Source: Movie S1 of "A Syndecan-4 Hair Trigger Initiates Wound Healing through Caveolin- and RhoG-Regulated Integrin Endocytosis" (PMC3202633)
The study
The authors ask how binding of the matrix protein fibronectin to the cell-surface receptor syndecan-4 affects another fibronectin receptor, α5β1-integrin, in cultured fibroblasts, and what this means for cell migration and skin wound repair.

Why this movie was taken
To watch integrin at the adhesion plane of living cells before and after a soluble ligand is added. Mouse embryonic fibroblasts express β1-integrin-GFP and are spread on 50K, a fibronectin fragment that binds integrin but not syndecan-4. TIRF microscopy (70 nm penetration depth) shows only GFP close to the coated surface; intensity is in rainbow false colour. Each panel is filmed for 5 min on 50K, then a white flash marks addition, then 5 min more. Panel A: H/0, a syndecan-binding fibronectin fragment. Panel B: H/0 precomplexed with heparin, which blocks its binding to syndecan-4 sugar chains. The legend says two frames per second, but the file's frame count suggests about one per 2 s. No clock or scale bar is visible.

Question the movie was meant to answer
Does β1-integrin signal in the adhesion plane change after either addition, and if so, where and how soon?

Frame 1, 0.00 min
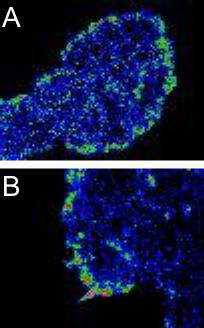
These fibroblasts grip the coated glass through β1-integrin, which, paired with α5, binds fibronectin outside the cell and links through talin and other adaptors to actin inside. Intact fibronectin also engages the heparan sulfate chains of syndecan-4, and in earlier fibroblast work that second signal, acting through PKCα and Rac1, was needed for full focal adhesions. Because 50K supplies only the integrin site, the cells are attached and spread but await the syndecan-4 signal. H/0 will supply it in A; heparin-blocked H/0 in B should not, so B tests whether any response needs syndecan-4's sugar chains.

At this pre-addition baseline, β1-integrin is already organised at the edge. In A it gathers in short patches around a rounded lobe, with weaker, speckled signal beneath the cell body, probably unclustered receptor in the ventral membrane. The cell in B holds denser peripheral clusters, strongest at a pointed corner that may be under tension, plus a streak farther inside. The two cells therefore start differently, and each is best compared with itself.

TIRF reports all GFP-tagged β1 near the glass, whether or not it is active, so a later loss could mean endocytosis, dispersal or membrane lifting away.

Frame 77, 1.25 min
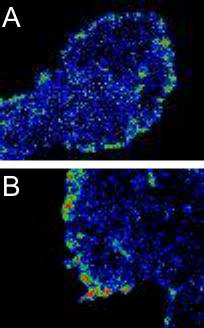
Before any ligand arrives, both fibroblasts hold their adhesions in place, but the amount of β1-integrin at them is not quite steady. In A, the rim patches, the patch beside the neck and a small ventral cluster just behind the distal rim all stay at their sites. Signal nevertheless falls modestly, by about a fifth along the lower margin toward the neck and a tenth under the cell body, with the clearest drop near 1.1 min. Because several sites and the ventral membrane dim together, early bleaching or a slight focus change is more likely than adhesion disassembly.

In B, the adhesions on the upper part of the free edge strengthen from about 0.4 min and end roughly a quarter brighter, with a smaller gain along the side edge above the corner. The cell is probably recruiting or clustering more receptor there, though closer membrane contact would look similar. The corner clusters and the inner streak persist, which fits stable, actin-linked adhesions. Integrin engagement by 50K is therefore enough to maintain these clusters and allow local growth, and any response to H/0 must exceed this spontaneous change.

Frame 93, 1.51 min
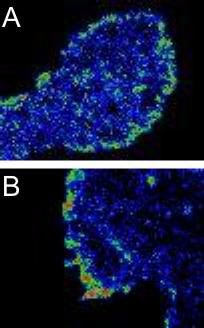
Still on 50K alone, both fibroblasts keep β1-integrin clustered at the same sites, with only modest changes in strength. In A, the patch beside the neck keeps its place and its average strength; its rises and dips from one frame to the next are no larger than the noise in this dim recording. The lower rim, the margin toward the neck and the ventral signal all regain some of what they had just lost. A gain shared by edge and underside suggests a small focus or membrane-height change more than new adhesion assembly. The small cluster behind the distal rim remains at its site, so at least one contact beneath the lobe is persistent.

In B, the corner strengthens slightly, most clearly at its tip, while the inner streak and the cluster on the lower edge just beyond the corner hold within their usual scatter. The gain along the upper free edge is retained, which fits lasting local recruitment or clustering of receptor rather than a passing fluctuation. These cells can thus add integrin at an edge with no syndecan-4 ligand.

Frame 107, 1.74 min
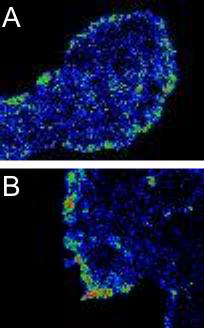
Still on 50K, the fibroblasts keep their β1-integrin adhesions in place as both recordings dim slightly. In B, the upper free edge, the side edge and the inner streak all weaken by about a tenth, and the surrounding ventral signal does not differ. The streak therefore loses nothing relative to its surroundings: it looks broken in single frames because it lies close to the faintest level displayed, so these frames give no sign that its integrin is dispersing. The lower-edge cluster just beyond the corner stays within its usual scatter, and the corner keeps its strength, consistent with a firmly anchored adhesion.

In A, the neck patch is steady in place. The upper distal cluster and the ventral speckle weaken modestly while the lower rim changes little. Receptor may be leaving the upper cluster, but a slight lift of the membrane or a small focus shift fits the parallel ventral loss as well. Neither cell shows a cell-wide redistribution of integrin.

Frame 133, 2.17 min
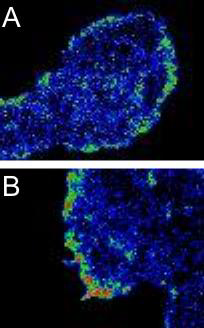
The fibroblasts are still on 50K alone, and in B β1-integrin signal strengthens along the free edge. The upper and side edges gain most, the side edge just above the corner by about a fifth, and it now carries a distinct cluster. The ventral membrane and the inner streak brighten as well, so part of the gain is shared by the whole cell and probably reflects focus or illumination. The side edge has been rising since the start, however, which favours some real local reinforcement there. The streak keeps its shape along one path, as expected if an underlying adhesion, perhaps along an actin bundle, holds it in place.

In A, the neck patch dips for several seconds and recovers in place, and the lower part of the distal rim weakens at about the same time; the upper part does not. A brief dip at sites that do not move fits varying contact or measurement scatter better than adhesions disassembling and rebuilding. The rim and the cluster behind it end near their starting strength, so A shows no lasting redistribution.

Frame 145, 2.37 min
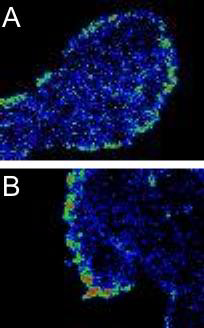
On 50K alone, the fibroblast in B keeps its pattern of β1-integrin contacts while the recorded signal falls across the whole cell. Over about twelve seconds the ventral membrane and inner streak lose about a third of their signal, and the corner, side-edge clusters and a compact cluster deeper inside also lose about a fifth to a quarter. Firm and weak contacts decline together and none moves, so a change in focus or illumination explains this better than selective membrane lifting or loss of the streak. The faint sites only seem to vanish because they drop below what the display shows, whereas the strong corner remains easy to see.

In A, the neck patch drops in a single frame and is back in the next, the rim varies within its usual scatter, and the small cluster behind the distal rim stays present. Neither cell is clearing integrin from its adhesions. This sets a caution for the test to come: a short loss must be judged against the whole cell, and only a lasting, site-specific one would point to adhesion turnover.

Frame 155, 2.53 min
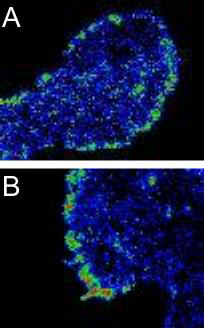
Still on 50K, the fibroblasts keep their main β1-integrin adhesions in place, and the cell in A carries a ventral cluster stable enough to follow. It lies under the lobe, just behind the distal rim, and stands above its surroundings in every frame of this interval, as it has in most frames since the start. Its strength varies from frame to frame without a trend. Such persistence for over two minutes suggests a small adhesion or a sustained membrane contact rather than fleeting touches. The neck patch varies in place, including a one-frame dip, and the distal rim shows no directed change.

In B, signal rises, dips and ends higher across the entire cell: the ventral membrane, streak, corner, side edge and deep cluster move up and down together. Real adhesions at such different sites would hardly assemble and disassemble in step within two seconds. The shared swing therefore probably comes from focus or illumination, and B's integrin pattern itself is unchanged.

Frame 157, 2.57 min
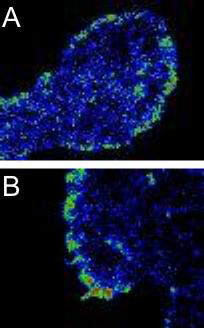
No addition flash is visible yet, and the fibroblast in B dims as a whole within one recorded step of about two seconds, while every contact stays where it was. The diffuse ventral β1-integrin signal falls most, by about a third, but the deep cluster falls as much, and the side edge, streak and corner also lose an eighth to a fifth. Endocytosis or adhesion disassembly could not act on all these sites at once in so short a time, and membrane lifting between firm contacts should have spared the contacts themselves. A shared focus or illumination change is the likeliest cause, and it says nothing about where the receptor is.

In A, the ventral speckle, the neck patch and the cluster behind the distal rim are all unchanged within scatter. The two panels were probably separate recordings, so A's steadiness does not rule out a recording change in B. No biological event can be read from this step.

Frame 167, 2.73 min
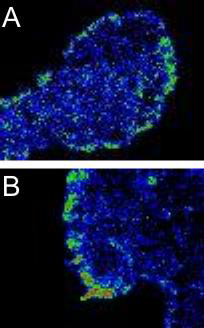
Still with no addition flash, the fibroblast in B regains signal across its whole area: ventral membrane, inner streak, deep cluster and corner all end brighter than at the dimmest point. The recovery is shared and quick, so it fits the recording returning to its earlier focus or brightness better than delivery of new receptor, and it confirms that no integrin had been lost. The corner clusters and the cluster on the lower edge just beyond them keep their sites, the latter with no net change. The inner streak remains along its usual path.

In A, the cluster behind the distal rim is somewhat weaker than at the start of the interval but still stands above its surroundings, so this contact persists. The neck patch and distal rim hold within their usual scatter. After nearly three minutes on 50K, neither cell has moved β1-integrin out of its established adhesions.

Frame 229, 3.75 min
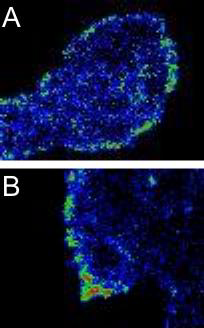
Still on 50K with no addition flash, the fibroblast in B builds up β1-integrin at its corner. Signal at the tip rises steadily by over a third in a minute, separate clusters merge as the notch between them fills, and a compact wedge of strong signal results. The cell is probably adding or clustering receptor at a corner under tension, and the margin there may be creeping outward slightly. The streak, upper edge and ventral membrane weaken only slightly, by about a tenth, so the corner's gain is local and cannot come from a brighter recording. This is the first sustained change in integrin distribution, and it happens without a syndecan-4 ligand.

In A, the patch on the lower distal margin ends about a fifth stronger, probably also by local recruitment. The cluster behind the distal rim stays above its surroundings, the neck patch changes little, and the rest of the rim holds. A therefore keeps its adhesions, with modest local exchange.

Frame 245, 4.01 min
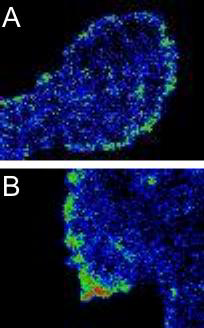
With no addition flash visible yet, the fibroblast in B keeps its β1-integrin concentrated at the corner, which holds the strength it had just gained. In the last frame alone, signal jumps across the whole cell: the ventral membrane, inner streak, deep cluster, side-edge clusters, lower edge and the patch across the concave margin all brighten at once. Until then these sites vary around a steady level. A gain everywhere in one step of two seconds is too fast and too general for receptor delivery or for adhesions assembling, so it is probably a flash of illumination or a focus change. It adds no evidence of recruitment.

In A, the neck patch, the chain of distal-rim clusters, the lower-rim patch and the ventral cluster behind the rim all remain at their sites with little net change. Both fibroblasts are therefore close to steady on 50K, apart from B's strengthened corner.

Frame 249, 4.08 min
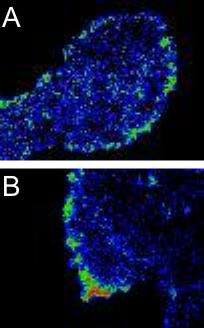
Still on 50K with no addition flash, the fibroblast in B returns from its one-frame brightening to its usual level. Over about four seconds the ventral signal, inner streak, deep cluster, side edge and lower edge all fall together, and the corner falls too, though by less. Because firm edge contacts dim along with the weak ventral signal, this is not membrane rising between anchored adhesions, nor can endocytosis empty so many sites in step. A shared focus or illumination change remains the best reading. The darker interior beside a brighter band near the free edge ends at a straight line produced by video compression, so it does not mark a boundary in the cell.

In A, the distal rim, the cluster behind it and the ventral speckle keep their usual strength. Neither cell has redistributed integrin.

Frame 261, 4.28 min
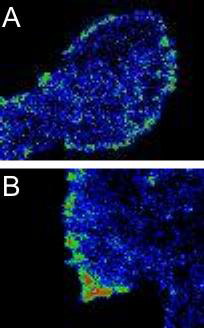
Still on 50K with no addition flash, the fibroblast in B goes on adding β1-integrin at its corner and along the side edge above it. The tip gains about a tenth in twelve seconds, and the side-edge clusters end stronger, whereas the ventral membrane, inner streak and deep cluster show no net change. The growth is therefore local. The cell is probably clustering more receptor in adhesions that bear tension, continuing the build-up already seen at this corner, although closer membrane contact there could contribute. The lower edge beside the corner also ends bright, but it varies too much to call a lasting gain.

In A, the neck patch persists in place, ending within its usual range. The ventral cluster behind the distal rim stays faintly above its surroundings, and the lower-rim patch holds. These adhesions are being maintained on 50K with no cell-wide change.

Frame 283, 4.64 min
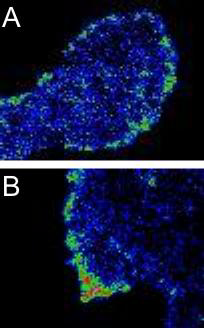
The fibroblasts are still on 50K with no addition flash, and A's established contacts strengthen modestly. The cluster behind the distal rim, the lower part of the distal rim and the patch on the lower distal margin all end somewhat brighter at their old sites. The ventral signal between them barely changes, so the cell is probably recruiting a little more β1-integrin into existing adhesions. The ventral cluster has been present at the same place throughout the recording so far, which fits a lasting adhesion better than a membrane briefly touching down. The neck patch holds.

In B, the corner keeps the strong signal it has accumulated, with its core intact, and the side-edge clusters stay near their highest level. The inner streak and ventral membrane remain at their usual weak level, with no directed change. By now B carries clearly more integrin at its corner than at the start, a real baseline trend that any later comparison must allow for.

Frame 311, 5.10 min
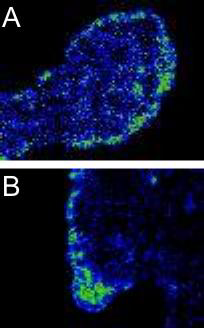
The white addition flash falls at about 4.97 to 5.07 min, so the final frame shows the fibroblasts' first moments with soluble ligand. In the last seconds on 50K, B's corner margin is already creeping outward, and A's neck patch strengthens.

Across the break, B changes abruptly although its H/0 is blocked by heparin. The pointed corner becomes rounded, and a weak margin extends well beyond the old β1-integrin cluster. The corner keeps its overall signal but loses its sharpest core, while the upper edge, inner streak, deep cluster and ventral membrane all fall, the ventral signal by about half. Such a broad loss together with a softer image points to focus or brightness changing during addition. The new margin is probably real advance or relaxation, perhaps during unrecorded time. None of this is clear evidence of internalisation.

In A, the distal rim strengthens, most in its lower part, and the ventral cluster behind it persists. The neck patch weakens by about a third and the nearby ventral signal dims slightly, an early local loss that later frames must test. No selective, cell-wide response to syndecan-4 engagement is evident yet.

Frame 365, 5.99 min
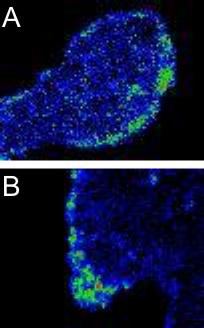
In the first minute after addition, neither fibroblast shows the broad loss of β1-integrin expected if receptor were being cleared from the adhesion plane. In A, where H/0 can engage syndecan-4, the lower distal-rim cluster stays strong and ends slightly stronger, the lower-rim patch holds, and the ventral cluster behind the rim persists. The ventral speckle is maintained. Losses are confined to weaker sites: the upper distal rim and the lower margin toward the neck each fall by about an eighth, and the neck patch remains at the reduced level it had when filming resumed. Syndecan-4 signalling may have begun, but exchange between sites or bleaching could produce losses this small.

In B, β1-integrin gradually fills the weak margin beyond the corner cluster, while the margin's outer limit stays put or draws back slightly. The cell is therefore probably organising integrin in a contact that formed around the addition, rather than still advancing. The corner keeps its strong network, and the upper edge and ventral signal recover a little, so B shows no clearance either.

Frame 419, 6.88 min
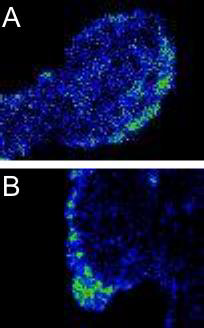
About one to two minutes after addition, the fibroblast in A still holds β1-integrin at its main adhesions, so receptor clearance has not clearly begun. The lower distal-rim cluster eases by about a tenth yet remains well above its level on 50K, and the lower-rim patch is unchanged, appearing as a longer, smoother band. The ventral cluster behind the rim also persists. Weaker sites decline more, including the upper distal rim, the neck patch and the lower margin toward the neck. The ventral signal falls by a similar tenth and fine detail softens, so a slow focus drift may account for much of this. Integrin uptake or adhesion turnover at the weak sites is possible but cannot be separated from that drift.

In B, with heparin-blocked H/0, the rounded corner keeps its strong integrin network and its short arm along the lower edge. This continued occupancy supports a real contact there. The side-edge foci hold their sites while dimming slightly, about as much as in A's weaker sites, so a selective effect of syndecan-4 engagement is not visible yet.

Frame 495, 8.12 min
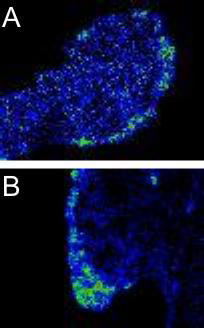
Between about two and three minutes after addition, the fibroblast in A begins a sustained loss of clustered β1-integrin. The lower distal-rim cluster and lower-rim patch stay strong until about 7.4 min, then weaken, and by 8.12 min they have lost roughly a third and a quarter of their signal. The diffuse ventral signal is unchanged. The image snaps back into sharp focus near 7.5 min, which splits the distal band into two groups and exaggerates the first step; decline nevertheless continues afterwards at constant focus. The nearby margin also draws in slightly, as if weakened adhesions no longer hold it.

Loss is not uniform. The upper distal rim gains, and a cluster on the lower margin toward the neck and a weaker one on the opposite margin become clearer, while the neck patch fades. Integrin is probably turning over among sites, perhaps with uptake under syndecan-4 signalling, but TIRF cannot show where it went.

In B, the side edge is unchanged and the corner's core weakens only slightly. The difference now favours a response that needs syndecan-4's sugar chains.

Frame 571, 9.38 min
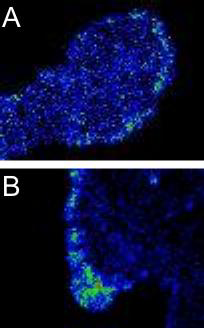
About three to four minutes after addition, the fibroblast in A keeps losing clustered β1-integrin, the clearest difference from B so far. The upper distal rim holds its compact clusters until about 8.75 min and then weakens, while the lower distal rim, lower-rim patch and the margin toward the neck fall further, leaving a thin, patchy line. The ventral cluster behind the rim, which had persisted since the start of the movie, sinks into its surroundings by about 9.1 min. The loss therefore reaches an inner contact as well as the edge. Diffuse ventral signal changes little, which argues against the whole membrane lifting or general bleaching. The lower distal margin recedes a little more as its adhesions weaken. Integrin is probably leaving clusters, either dispersing in the membrane or being endocytosed under syndecan-4 signalling.

In B, with blocked H/0, the corner network eases by only a few per cent and the side-edge foci hold, so a contact of similar kind is maintained where syndecan-4 is not engaged. This strengthens the case that A's decline needs its sugar chains, within the limits of one cell each.

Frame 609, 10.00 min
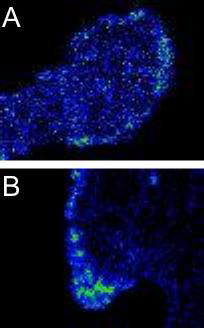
In the last half minute, nearly five minutes after addition, the fibroblast in A has little clustered β1-integrin left in its lower rim, and the loss does not reverse. The lower distal rim and lower-rim patch settle at their lowest levels, close to the ventral speckle, and the upper distal rim stays thin. The last frame shows a broader distal band, but the frames just before it do not, so this is not regathering. Only the cluster on the lower margin toward the neck brightens slightly; some receptor may return there by exchange or recycling. The diffuse ventral signal remains, and the margin stays drawn in.

In B, the corner network persists and the side-edge foci are only slightly weaker. In other fibroblast work, H/0 triggered integrin endocytosis that required caveolin, with RhoG acting downstream of syndecan-4 (PMC4505459), and membrane β1-integrin fell within ten minutes. A's delayed, lasting loss fits that process. However, this is one cell per condition, focus changed during filming, and TIRF cannot distinguish internalisation from dispersal, so the link to syndecan-4 stays strong but indirect.

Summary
Fibroblasts hold fibronectin through α5β1-integrin, linked by adaptors to actin, while syndecan-4's heparan sulfate chains sense a second site on fibronectin. On 50K, which lacks that site, both cells kept β1-integrin clustered at fixed sites for about 5 min. Frame-to-frame swings in B affected edge, streak and underside together, so they reflect focus or illumination more than membrane movement. The lasting baseline changes were early dimming in A, to about 2 min, and a build-up at B's edge and corner, the corner mainly from about 2.7 min.

The addition flash falls at about 4.97 to 5.07 min. Across it B's corner rounded and its upper edge, streak and ventral signal dropped despite heparin-blocked H/0, with a softer image; the corner network then persisted to 10.00 min.

In A, H/0 could engage syndecan-4. The neck patch was weaker when filming resumed and kept fading. The lower distal rim and lower rim first strengthened or held, weakened from about 7.4 min, and were at their lowest by 9.6 to 10.00 min. The ventral cluster behind the rim was lost by about 9.1 min, while diffuse ventral signal remained.

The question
Yes for A, with limits. After H/0, clustered β1-integrin falls in A, mainly along the lower distal rim, lower rim and margin toward the neck, starting clearly about 2.3 min after addition (7.4 min) and lasting to the end. Against the last half minute on 50K, when the image was also sharp, these sites lose about a third to a half of their displayed signal; the upper distal rim ends near its baseline and the ventral signal about a tenth lower. A refocus at 7.5 min exaggerates the first step but not the later decline, and there is no regathering of the rim. After blocked H/0, B's corner falls by only about a tenth between 5.10 and 10.00 min, but B's signal had already dropped across the addition. The contrast supports a delayed, lasting loss that needs syndecan-4's sugar chains without proving it: there is one cell per condition and focus changed in both. Bleaching alone is unlikely, since A's ventral signal changed little. TIRF cannot distinguish endocytosis from dispersal.

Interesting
1. B's corner gathers integrin on 50K alone: tip signal rises by more than half between 2.7 and 4.9 min and the margin begins to creep outward. By 5.10 min a rounded margin lies well beyond the cluster, and integrin fills it by 5.99 min. The rounding may extend a protrusion already under way, or heparin or flow may have disturbed the cell. I am confident of the build-up, unsure of the cause of the jump. Adding buffer or heparin alone, with membrane and paxillin markers, would test this.

2. In A, a small ventral cluster stays at one site for over eight minutes and then disappears as the rim declines. The response may therefore reach inner adhesions, not only the edge. Confidence is moderate that it is one contact, low for its identity. Paxillin and tensin labels with a focus lock would help.

3. In A, clustered integrin falls far more than diffuse ventral integrin, and the lower distal margin draws in by several per cent of the lobe's width as it does so. Receptor may leave adhesions that had been holding the edge. Confidence is moderate for the association, low for its cause. Photoactivating rim integrin, with a surface-versus-internal label and endocytosis blocked, would separate lateral dispersal from uptake, and traction imaging would test the loss of anchorage.

